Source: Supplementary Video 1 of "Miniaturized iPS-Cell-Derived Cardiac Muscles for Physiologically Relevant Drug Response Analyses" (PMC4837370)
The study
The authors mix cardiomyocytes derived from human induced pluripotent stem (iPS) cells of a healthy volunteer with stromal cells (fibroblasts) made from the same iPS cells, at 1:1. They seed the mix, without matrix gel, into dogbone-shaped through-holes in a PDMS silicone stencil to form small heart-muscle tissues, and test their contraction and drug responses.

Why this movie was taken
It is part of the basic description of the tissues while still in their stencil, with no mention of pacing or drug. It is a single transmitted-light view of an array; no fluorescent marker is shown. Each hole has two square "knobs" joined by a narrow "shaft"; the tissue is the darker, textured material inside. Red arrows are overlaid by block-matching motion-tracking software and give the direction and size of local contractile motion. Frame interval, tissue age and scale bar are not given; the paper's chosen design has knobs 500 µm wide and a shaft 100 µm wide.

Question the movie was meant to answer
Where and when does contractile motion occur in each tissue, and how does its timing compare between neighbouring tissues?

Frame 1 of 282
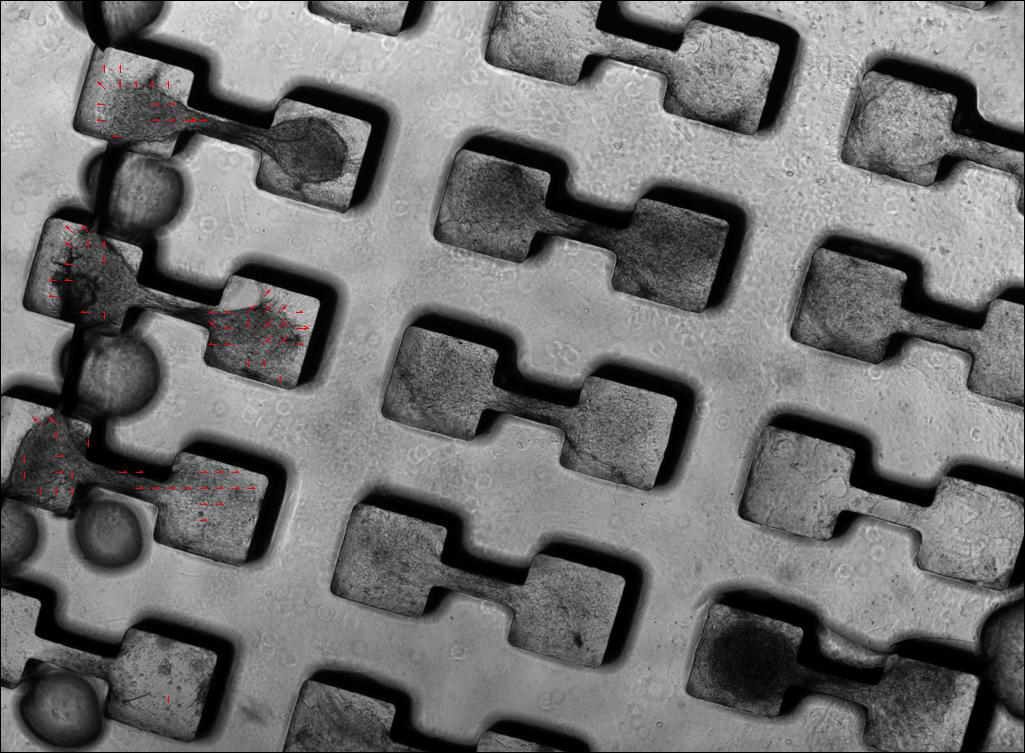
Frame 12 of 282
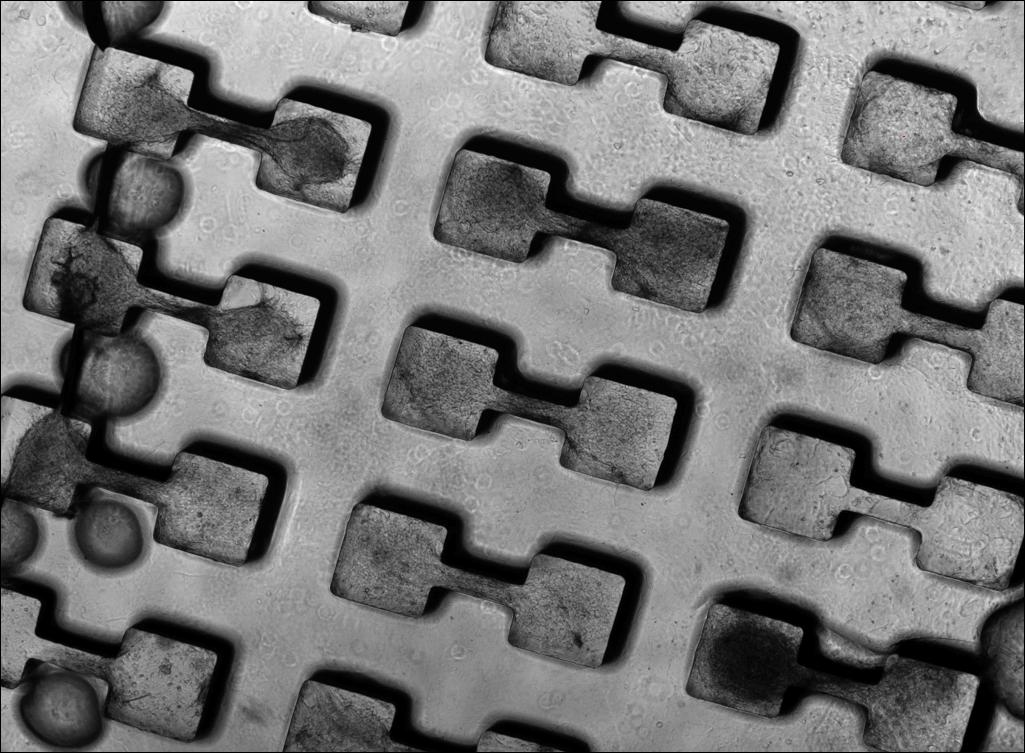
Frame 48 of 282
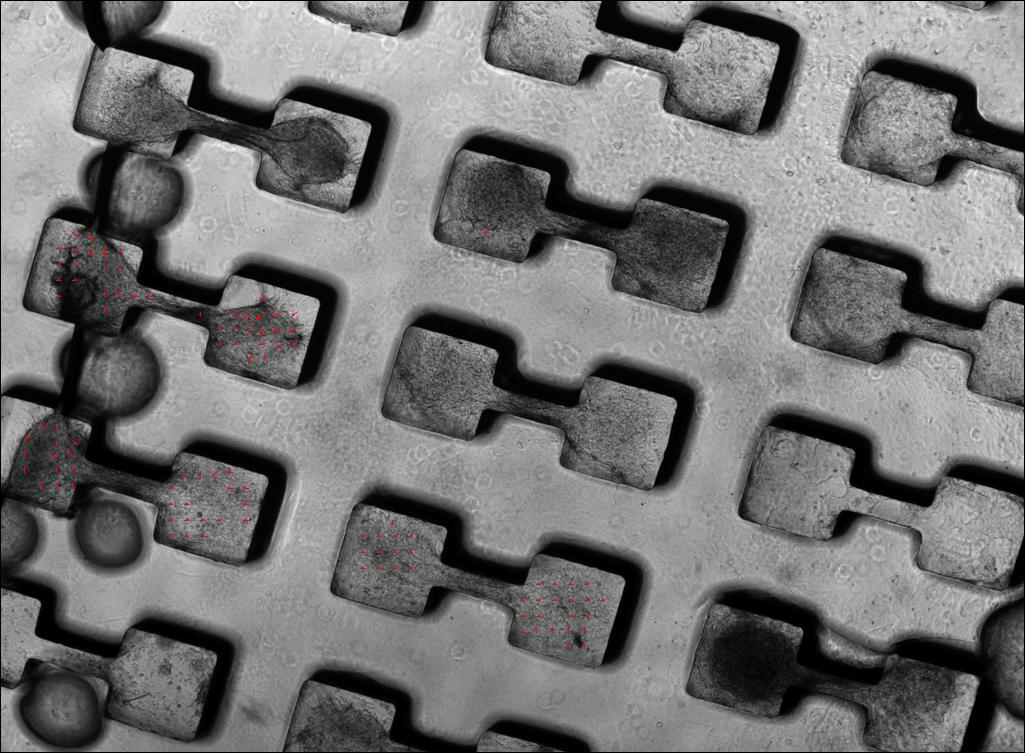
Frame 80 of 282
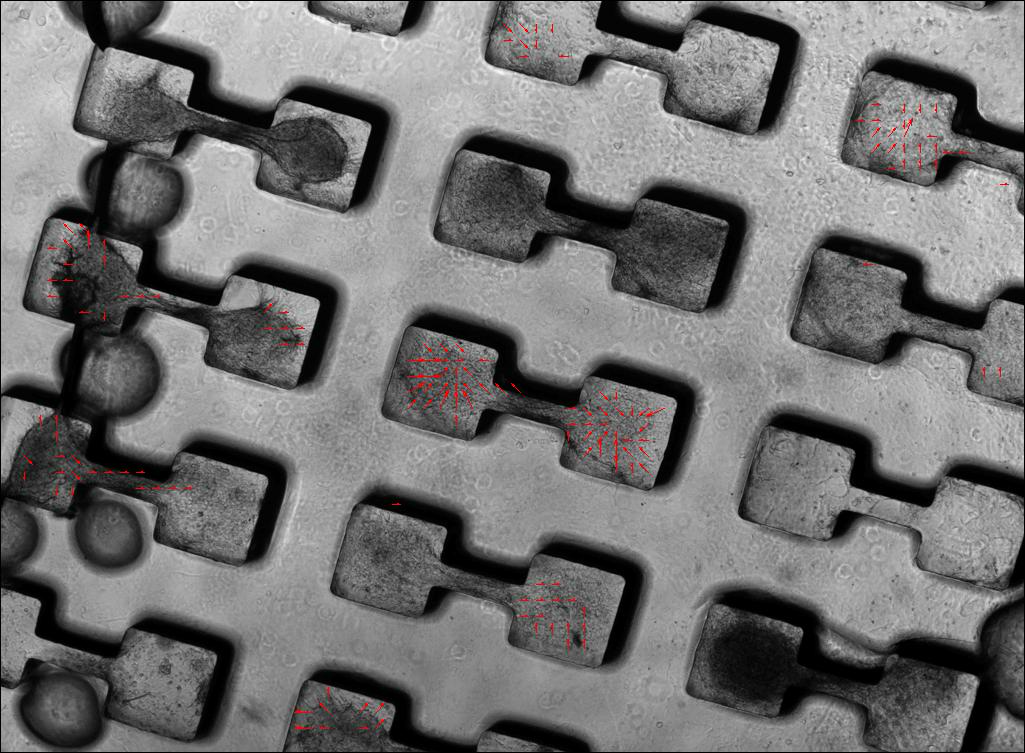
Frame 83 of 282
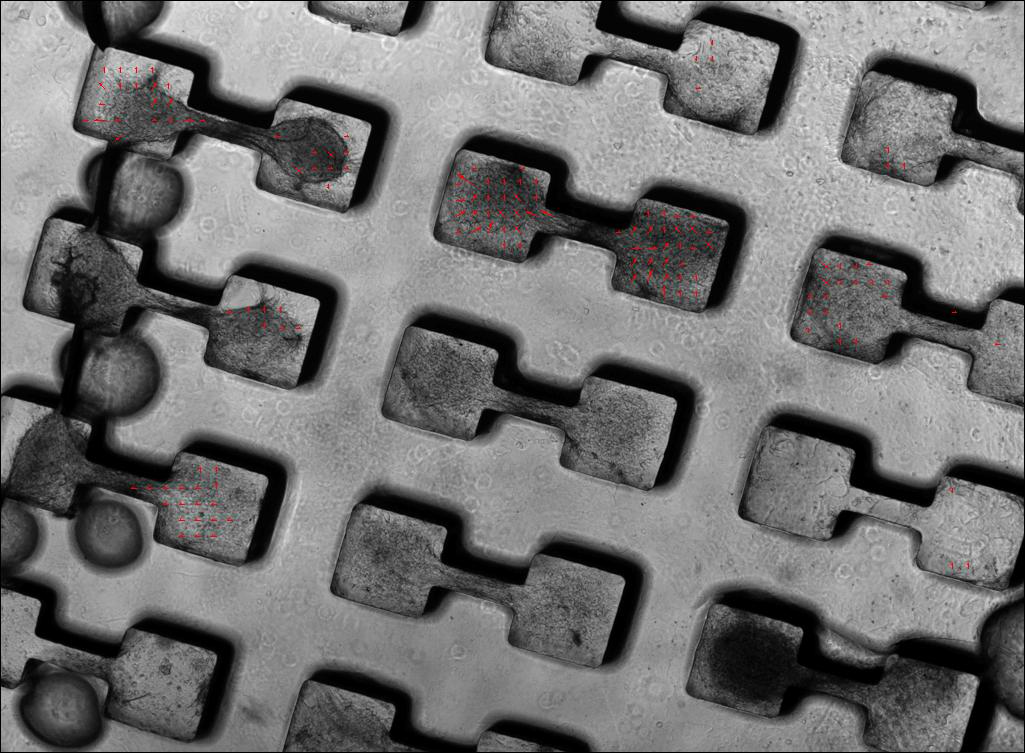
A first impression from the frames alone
Dense corner muscle follows every second upper-corner beat at a fixed delay. The notes record contraction starts at 41, 85, 130, 176, 219 and 263, each about five frames after every second upper-corner beat, six out of six, with none after the beats between. The relaxation at 7-9 extrapolates back to a start near -3, which fits the same series. Two independent pacemakers would need an almost exact 2:1 rate ratio to keep this delay for about 220 frames. Inference: 2:1 conduction block, or subharmonic locking of a slow pacemaker, across supposedly isolated tissues. The authors read the tissues as electromechanically independent.

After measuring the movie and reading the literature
Separate mini heart muscles beat two-to-one
In one 20-second movie of small human heart muscles said to beat independently, one muscle contracted at a fixed delay after every second beat of its neighbours (6 of 6 beats), with a pale muscle between them following every beat at a shorter delay, so these muscles are probably, but not provenly, connected.

The tests that would prove a link between these muscles (pacing one, imaging voltage, cutting the silicone, recording for longer) cannot be done on this file, and a search for a moving bridge to the corner muscle found none. What follows is a timing result with an inferred cause.

The timing is real. The dense corner muscle contracts six times, and all six contractions come 4.6-5.2 frames after an even-numbered beat of the upper-right group; none of the six odd-numbered beats is followed, even by a small twitch. Arrow counts and pixel tracking agree. Frames are not repeated, whole-field motion is tiny, and left-column muscles do not share the corner muscle's timing deviations, so a faulty frame clock is unlikely. At 14 frames per second the lag is about 0.35 s.

Could two regular clocks do this by luck? For one chosen pair, at most about 0.5%; allowing for the best pair among five clusters, 2-3%. The main added support is the pale muscle in between. It beats with the upper group 12 times of 12, 1.9-2.7 frames late, and the corner muscle follows every second one of its beats by 3.1 frames. Their shared early and late beats (r = 0.97) help less than they seem to, because two unlocked muscles give about 0.65.

Locking between holes is not confined to this column: three left muscles beat 1:1 in 10 of 10 beats. But the left and upper groups are not locked to each other, so the authors' word 'independent' fits some pairs. The pair they plot in Figure 3B comes from this array and is one of those. Other main figures and Supporting Figure 2 show no timing between muscles.

Cells on the silicone are a plausible link. Texture like cells covers it, and the land beside the upper group moves with the beat, though further down the signal is weak. Passive dragging is unlikely because the corner muscle's contraction is much longer, 12.0 against 7.7 frames. Stretch as a trigger is not excluded, nor can a conducting follower be told from a slow pacemaker pulled into step.

Similar 2:1 to 4:1 following is published for engineered tissue in rabbit hearts. New here is its appearance among muscles presented as independent replicates: one movie, one follower, six beats.

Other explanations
1. Coincidence of independent regular pacemakers (about 13%). For: very regular clocks, six beats, look-elsewhere chance 2-3%. Against: the T12 stepping stone and other 1:1 groups, which the simulation does not count.

2. Mechanical coupling or stretch activation as main cause (about 10%). For: land beside T11 moves with T11. Against: no land motion above control near T13; T13 keeps a contraction 12.0 frames wide against 7.7 for T11, so it is not passively dragged. This does not exclude stretch as a trigger.

3. Field coupling without gap junctions (about 5%). For: proposed in PMC12477673. Against: modelled there across 25 um beside a whole heart.

4. Tracking, vibration or frame-clock artefact (<2%). Against: arrows and pixels agree; no repeats; negligible shift; left-column control r about -0.1.

5. External pacing (<3%). Against: described as spontaneous; two clusters have different periods, 22.2 and 26.7 frames.

(Percentages are judgement; rivals 2 and 3 are alternative routes for real coupling, not additions to the 80%.)

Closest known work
Nearest: PMC12477673 (opened, passages read): small human iPSC heart tissues implanted in rabbit hearts intermittently entrain at 2:1 to 4:1 with near-constant delay, one Wenckebach-like case; field effect proposed. Same: n:1 following with fixed delay across a gap. Different: the driver is a whole heart.

PMC3123623 (opened, passages): fibroblast-bridged cardiomyocytes on a chip synchronise with 0.7-11 ms delay. Different: far shorter gap and delay; no 2:1 in passages read.

PMC10891142 (opened, passages): simulated fibroblast-linked myocytes show 1:1, intermittent and no response; cites conduction up to 300 um (Gaudesius 2003, not opened). Different: simulation.

PMC10932571 (opened, keyword passages): later micro-heart-muscle paper; no coupling between muscles found.

PMC4837370 (source): states independence.

Left as new: apparent 2:1 following, and 1:1 groups, among muscles in separate holes of an array presented as independent.

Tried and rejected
Intensity difference contaminated by vibration, replaced by optical flow. T12 from the whole box failed; single knobs worked. Moving bridge T12-T13: not found. T11-T12 land: visible by eye, weak by number. Small T13 twitches on skipped beats: none. T13 locked to T1-T4, T6-T9 instead: no, R at most 0.26. Residual correlation as strong proof: downgraded, since unlocked T8/T9 give about 0.65. Single-pair chance of 0.5%: replaced by 2-3% with look-elsewhere. Full Wenckebach in T6: not established. Video 2: too few beats.

